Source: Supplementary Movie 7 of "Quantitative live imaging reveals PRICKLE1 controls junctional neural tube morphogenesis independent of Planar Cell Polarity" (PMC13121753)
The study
The authors use live imaging, cell tracking and targeted manipulations in transgenic quail embryos to study how the neural tube forms at the junctional zone, the region between primary and secondary neurulation, just rostral to the primitive streak.

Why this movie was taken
It follows cells that report expression of SLUG, a SNAIL-family gene known for its role in the primitive streak. A Lifeact-EGFP quail embryo (blue, F-actin, which outlines the cells) was electroporated at about the 1-somite stage with a plasmid driving membrane-mScarlet from a SLUG enhancer (red to white, brighter for stronger signal). Labelling is mosaic. Filming begins at about the 5-somite stage; no knockdown or drug is described for this movie. One panel shows a frontal plane of the posterior region boxed in the schematic: anterior is up, medial is in the centre and lateral is on both sides. Green arrowheads mark selected cells. The printed clock runs from 0 to 315 min. Scale bar 50 µm.

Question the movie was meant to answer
What do SLUG reporter-positive cells in the junctional zone do over time, in position, shape and visibility in this plane?

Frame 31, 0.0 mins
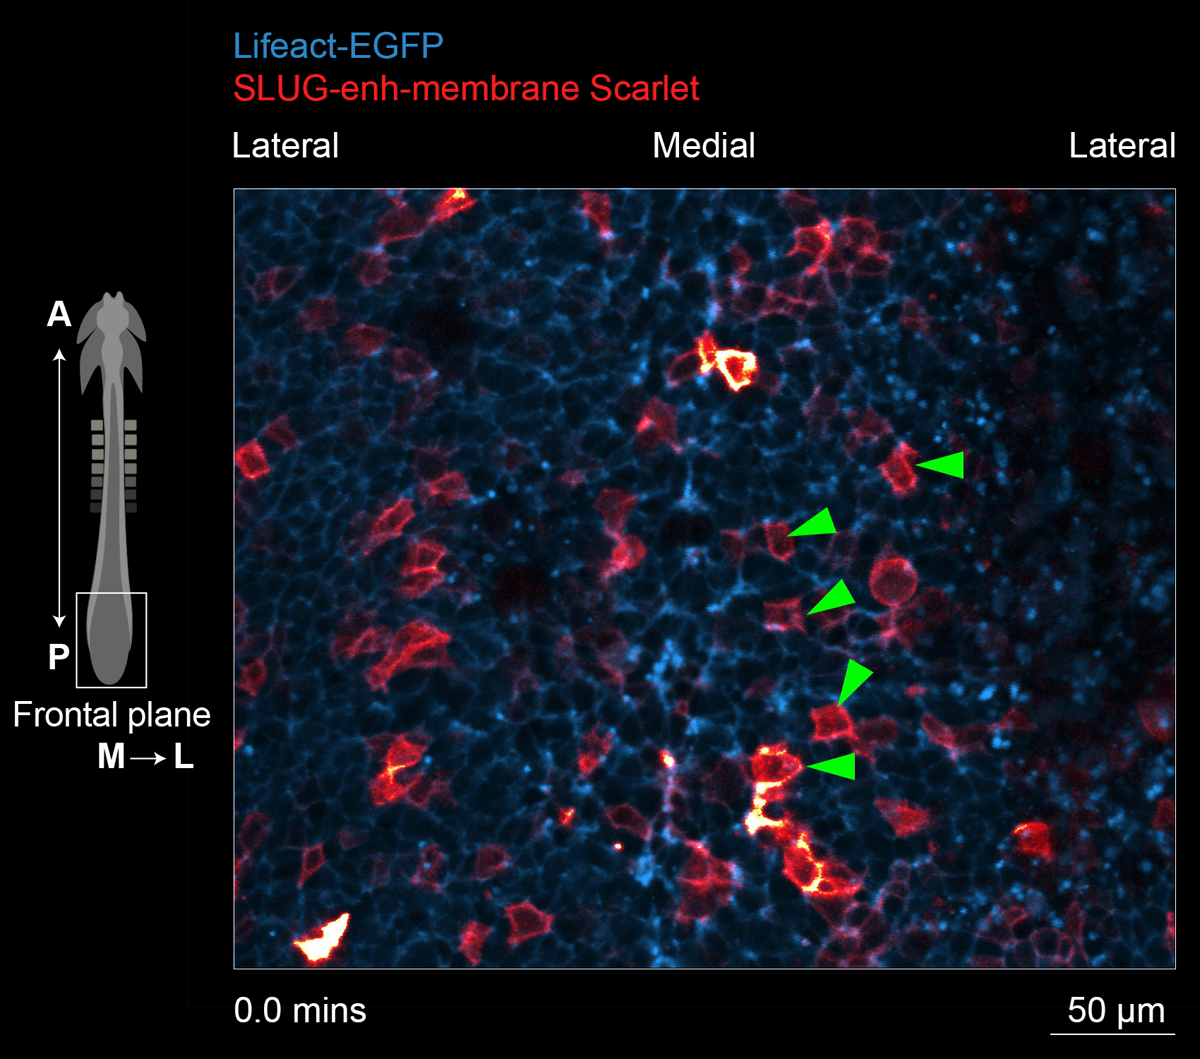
The junctional zone is where an embryo hands over from folding a neural plate to building neural tube from the tail-bud region, and here it is still a continuous, tightly packed cell sheet. Lifeact-EGFP marks cortical F-actin, outlining a mesh of small polygonal cells, with brighter actin patches along the midline, where medial cells may be constricting or remodelling contacts. The sheet fades into puncta at one lateral edge, probably because the tissue curves out of the plane there.

SLUG represses epithelial genes, and in the primitive streak SNAIL-family factors help cells loosen junctions and ingress. The question is whether SLUG-enhancer-active cells here leave the sheet or stay within it and move. Reporter-positive cells are scattered on both sides of the midline, singly and in small clusters, at very different brightness, which reflects plasmid dose as well as enhancer activity. Unlabelled neighbours may simply lack plasmid.

The five marked cells lie on one side of the midline, at different distances from it. Most are angular and fitted against their neighbours, so enhancer activity does not yet mean an obvious loss of epithelial packing. One large round cell nearby is probably in mitosis. Because mScarlet persists, later disappearance would more likely mean leaving this plane than switching SLUG off.

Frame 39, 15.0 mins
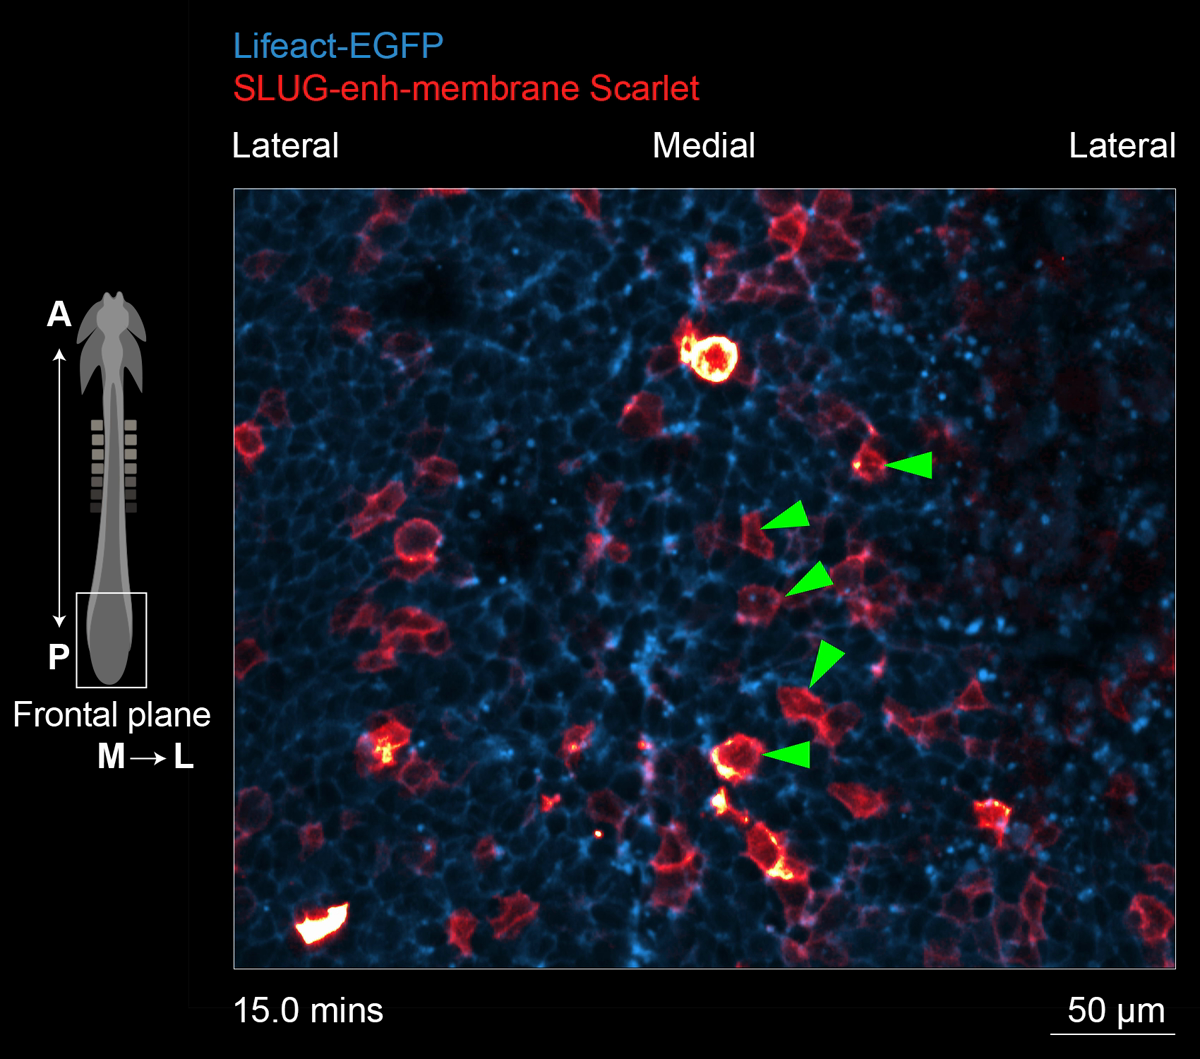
The junctional-zone sheet is converging on its midline, and the SLUG reporter-positive cells are travelling within it. The whole field slides toward one side, so the midline actin patches are the fair reference: measured against them, labelled cells on both flanks come closer by roughly 2-8 µm in 15 min, with a median near 4-5 µm. Many keep their neighbours and local order, which suggests collective tissue movement, probably with modest cell rearrangement, more than solitary migration.

All five marked cells remain in this plane, so none has yet ingressed out of view. Four change outline only modestly, while the most posterior one has rounded up and drawn away from the bright membrane trailing behind it. That could be mitotic entry or loosening before ingression. Rounding also appears in a bright anterior cell and one on the opposite flank. The large round cell noted earlier is gone, with angular labelled cells, perhaps its daughters, near its place, which favours division.

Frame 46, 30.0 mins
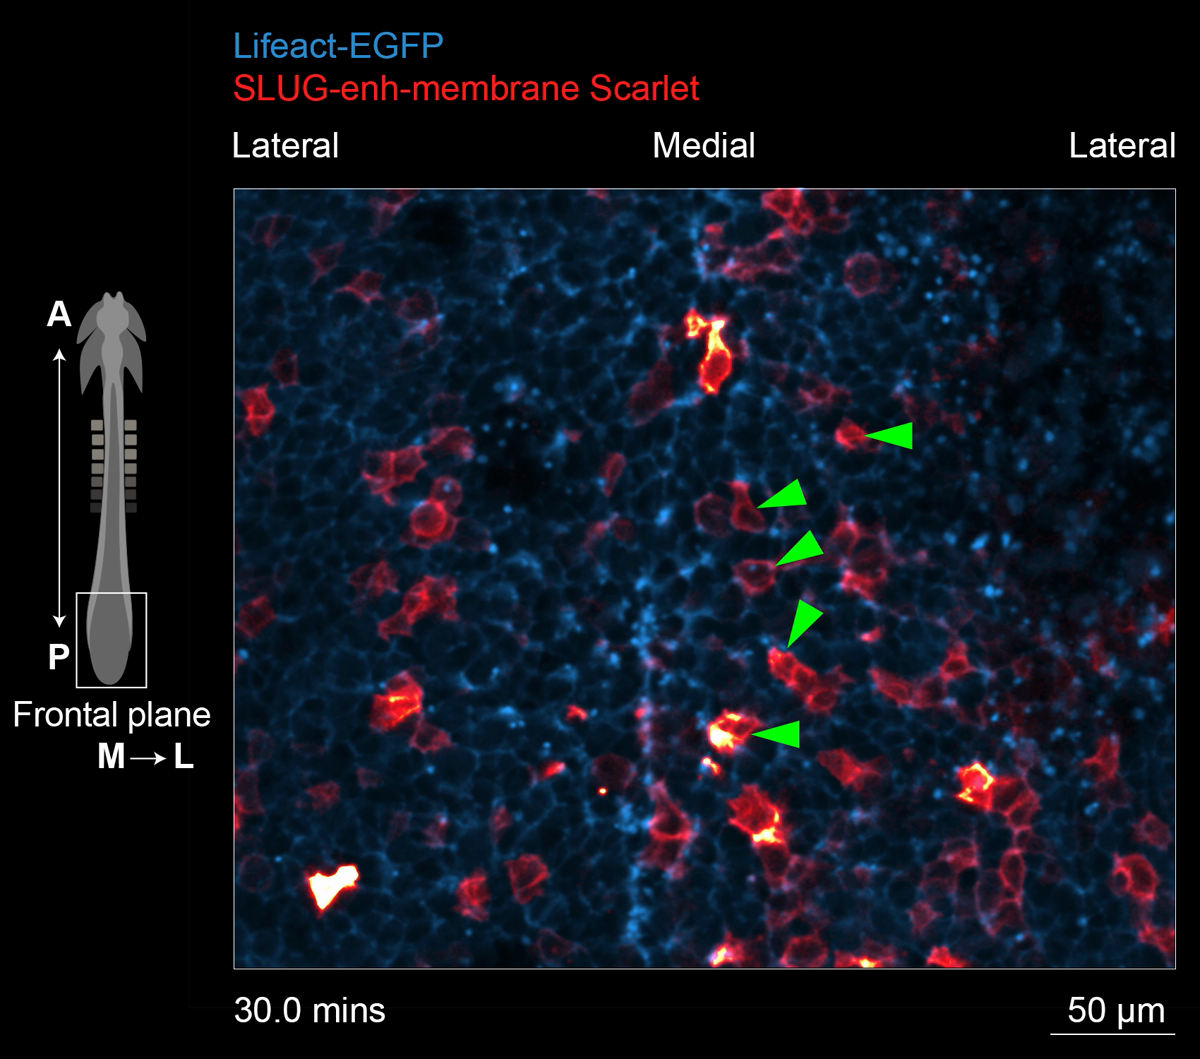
The tissue keeps converging, and the movement is graded with distance: relative to the midline actin, the two most lateral marked cells, roughly 80 and 65 µm out, each move inward about 5-8 µm, while the three nearer ones, 35-40 µm out, move about 3-5 µm. Opposite-flank cells also approach, by roughly 2-5 µm. This is the pattern expected of a narrowing sheet, more than of cells each crawling independently. The roughly 8-15 µm anterior shift is shared with the midline, so it says little about the cells themselves. Midline actin in the posterior half now forms a straighter line, perhaps as medial contacts align or contract.

All five marked cells remain visible. The most posterior one is angular again, so its rounding was not a steady progression to exit; it may have divided, but two daughters cannot be distinguished. The bright anterior cell also loses its roundness and elongates. Near the midline, an unmarked reporter-positive cell shrinks to a small bright profile, which could be apical constriction or early ingression, though a tilt of the tissue through this plane could look similar.

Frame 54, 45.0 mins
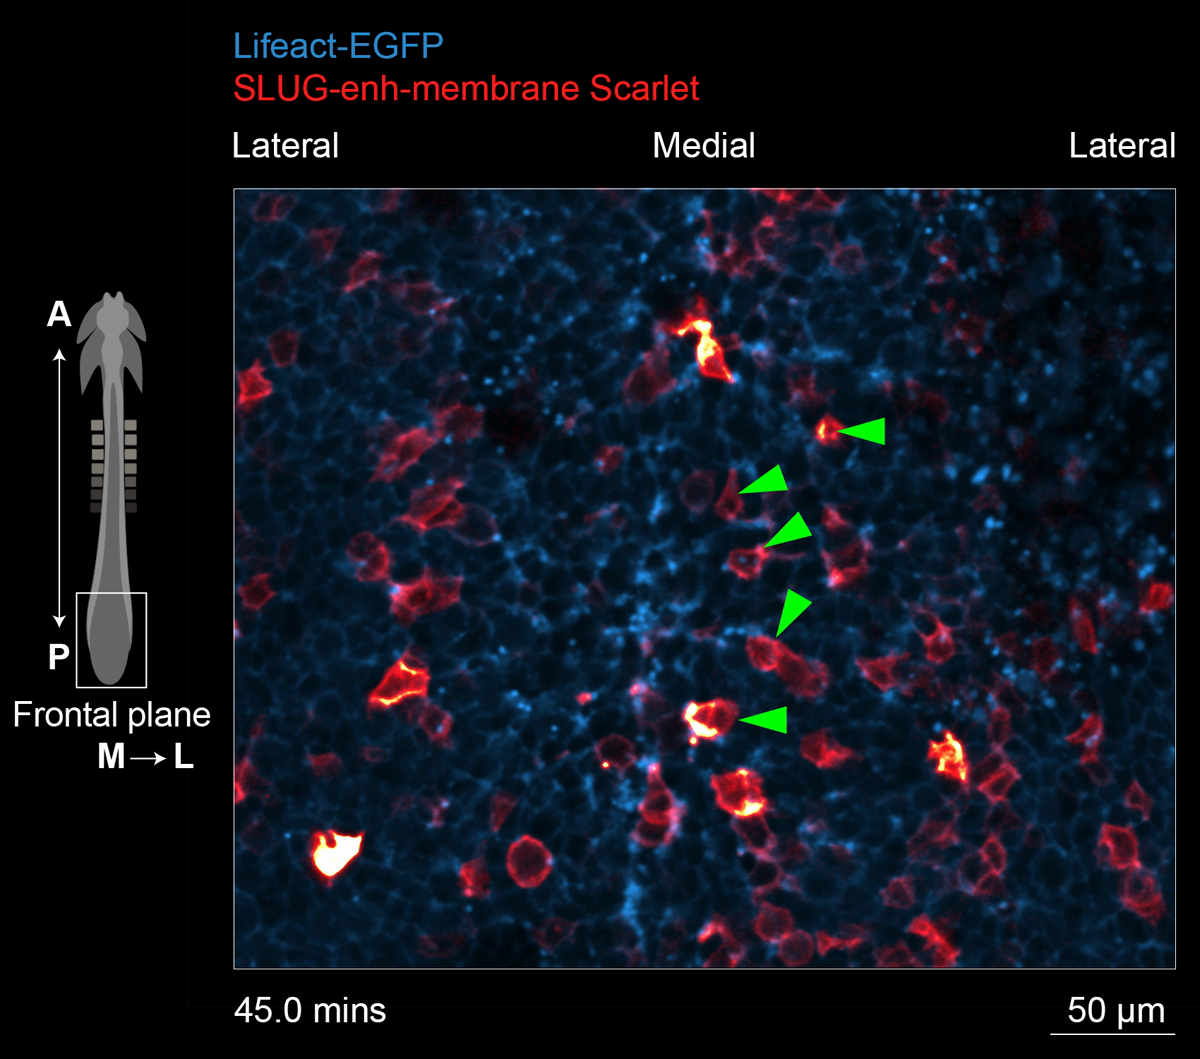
The SLUG reporter-positive cells keep converging with the sheet, and some are now reducing the area they occupy in this plane. Relative to the midline actin, the most lateral marked cell moves inward about 7 µm and most of the others roughly 5 µm; opposite-flank cells approach by about 3-4 µm, so narrowing remains two-sided.

The most lateral marked cell has contracted to a compact profile with brighter membrane, the next is a narrow wedge, and the third is slightly smaller. Membrane crowded into a smaller outline fits apical constriction, though sectioning at a different depth could look similar. The two posterior marked cells do not shrink, so the change is not synchronous. Two tiny unmarked profiles, one on each flank, are no longer visible, possibly having left this plane.

On the opposite flank, an angular cell swells into a smooth sphere, probably mitotic rounding. Reporter-positive cells therefore appear to divide as well as constrict, and rounding alone is weak evidence for exit.

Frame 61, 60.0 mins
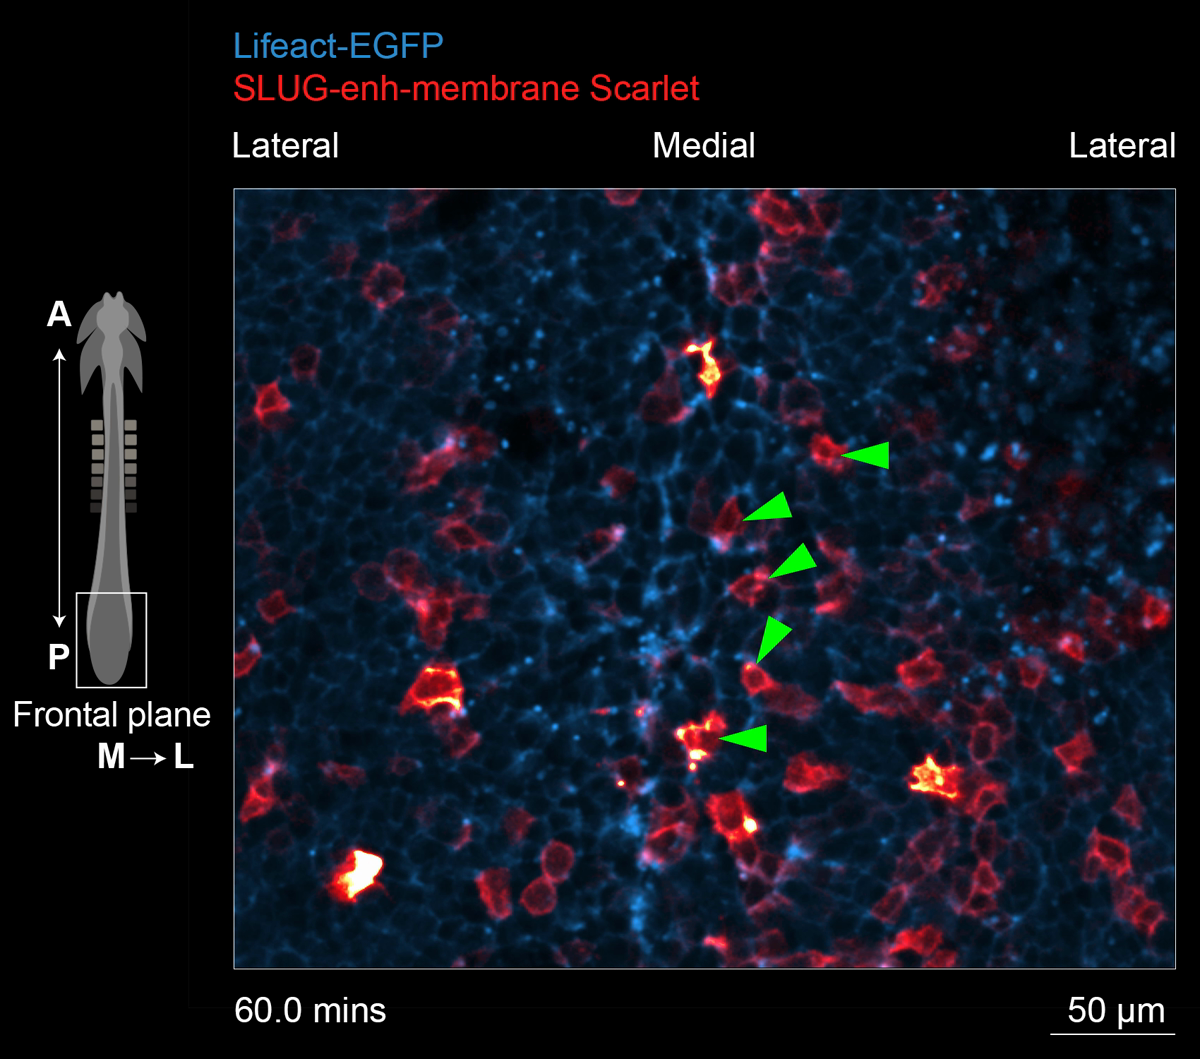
A reporter-positive cell on the opposite flank has completed division. The sphere seen at 45 min is replaced by two smaller, touching cells, set mainly along the anterior-posterior axis, which confirms mitotic rounding there. Both daughters stay in this plane with membrane reporter, so SLUG-enhancer activity does not preclude proliferation.

Convergence continues from both sides. Relative to midline actin, marked cells approach by roughly 2-8 µm, the two posterior ones most, and the bright angular cell on the opposite flank by about 10 µm. The shared posterior shift says little about the cells.

Shape change remains asynchronous. The fourth marked cell, counting from anterior, shrinks to a compact profile, while the most posterior becomes lobed with bright membrane spots, possibly from junction remodelling or protrusion. The most lateral one widens again and dims, so its earlier contraction was not a steady constriction; it may be pulsatile, or the cell may be sectioned at another depth. All five remain in plane, so none has ingressed out of view.

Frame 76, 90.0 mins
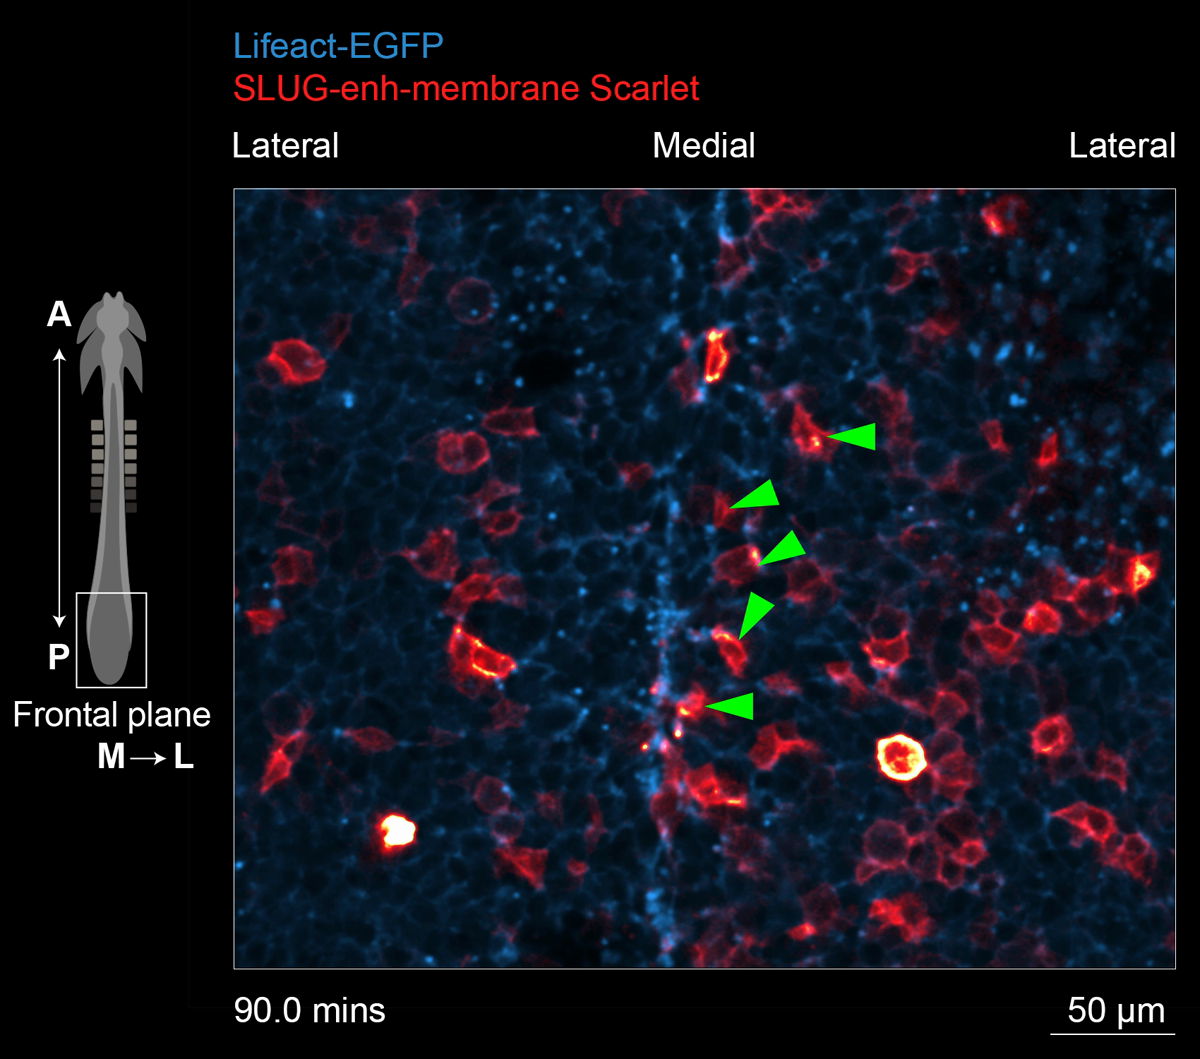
The SLUG reporter-positive cells keep converging, and the most posterior marked cell has now come up beside the midline. Relative to midline actin it closes from about 20 µm to about 10 µm; the fourth moves inward about 15 µm and the other three roughly 6-12 µm, so all five are being carried in. The opposite bright angular cell also approaches by about 15 µm.

At the midline the most posterior cell goes from a broad wedge to a small profile with bright membrane next to the actin line. That fits apical constriction before ingression, though part of it may already lie out of plane. The fourth cell lengthens again and the third enlarges, so shrinkage is neither steady nor shared.

Shrinkage also occurs far from the midline: the brightest cell of the opposite flank, about 100 µm out, loses roughly a third of its outline. The two daughters on that flank dim to slender, then tiny profiles, probably as they narrow or their bodies move deeper after mitosis. A bright cell on the marked side rounds into a sphere within 15 min, probably entering mitosis. All five marked cells remain visible.

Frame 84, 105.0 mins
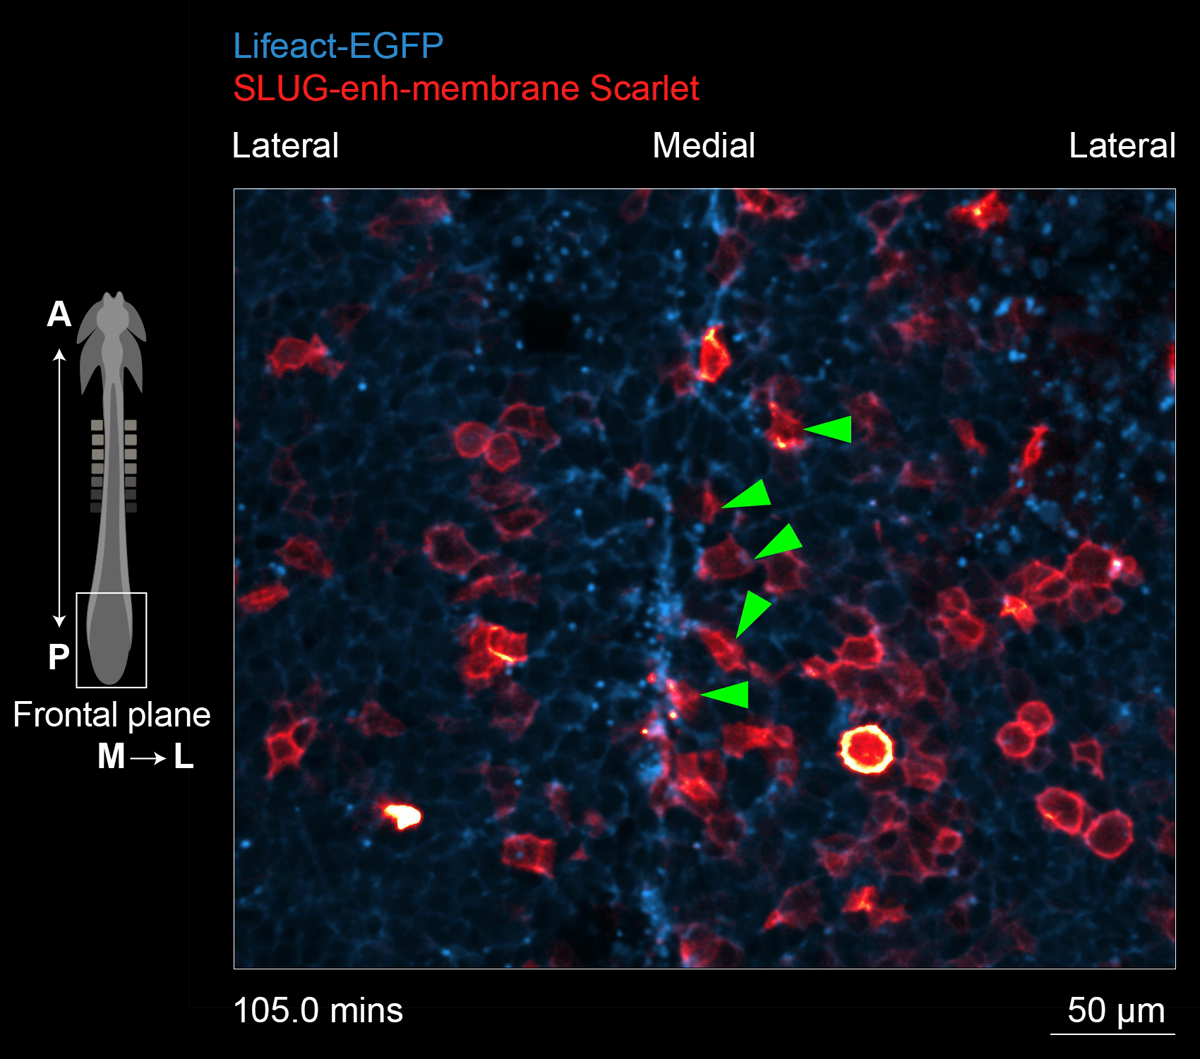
Proliferation now dominates the local shape changes. On the marked side, a rounded lateral cell has become two round, touching cells, and a similar pair replaces a rounded cell on the opposite flank; both fit recent division. Farther posterior and lateral, two angular neighbours have swelled into spheres, probably entering mitosis nearly together, perhaps because they are sisters. The very bright sphere remains undivided but travels about 14 µm medially, so rounding does not prevent a cell being carried with the converging tissue.

Convergence is uneven over this interval: many lateral cells on the marked side approach the midline actin by about 10 µm, against roughly 0-6 µm opposite. The most lateral marked cell closes about 10 µm; the others only 2-5 µm.

The most posterior marked cell dims but stays beside the midline, with membrane-bright spots next to it. This may be early ingression, but a deeper section could look the same. The second narrows to a sliver while the fourth stays elongated. All five remain visible.

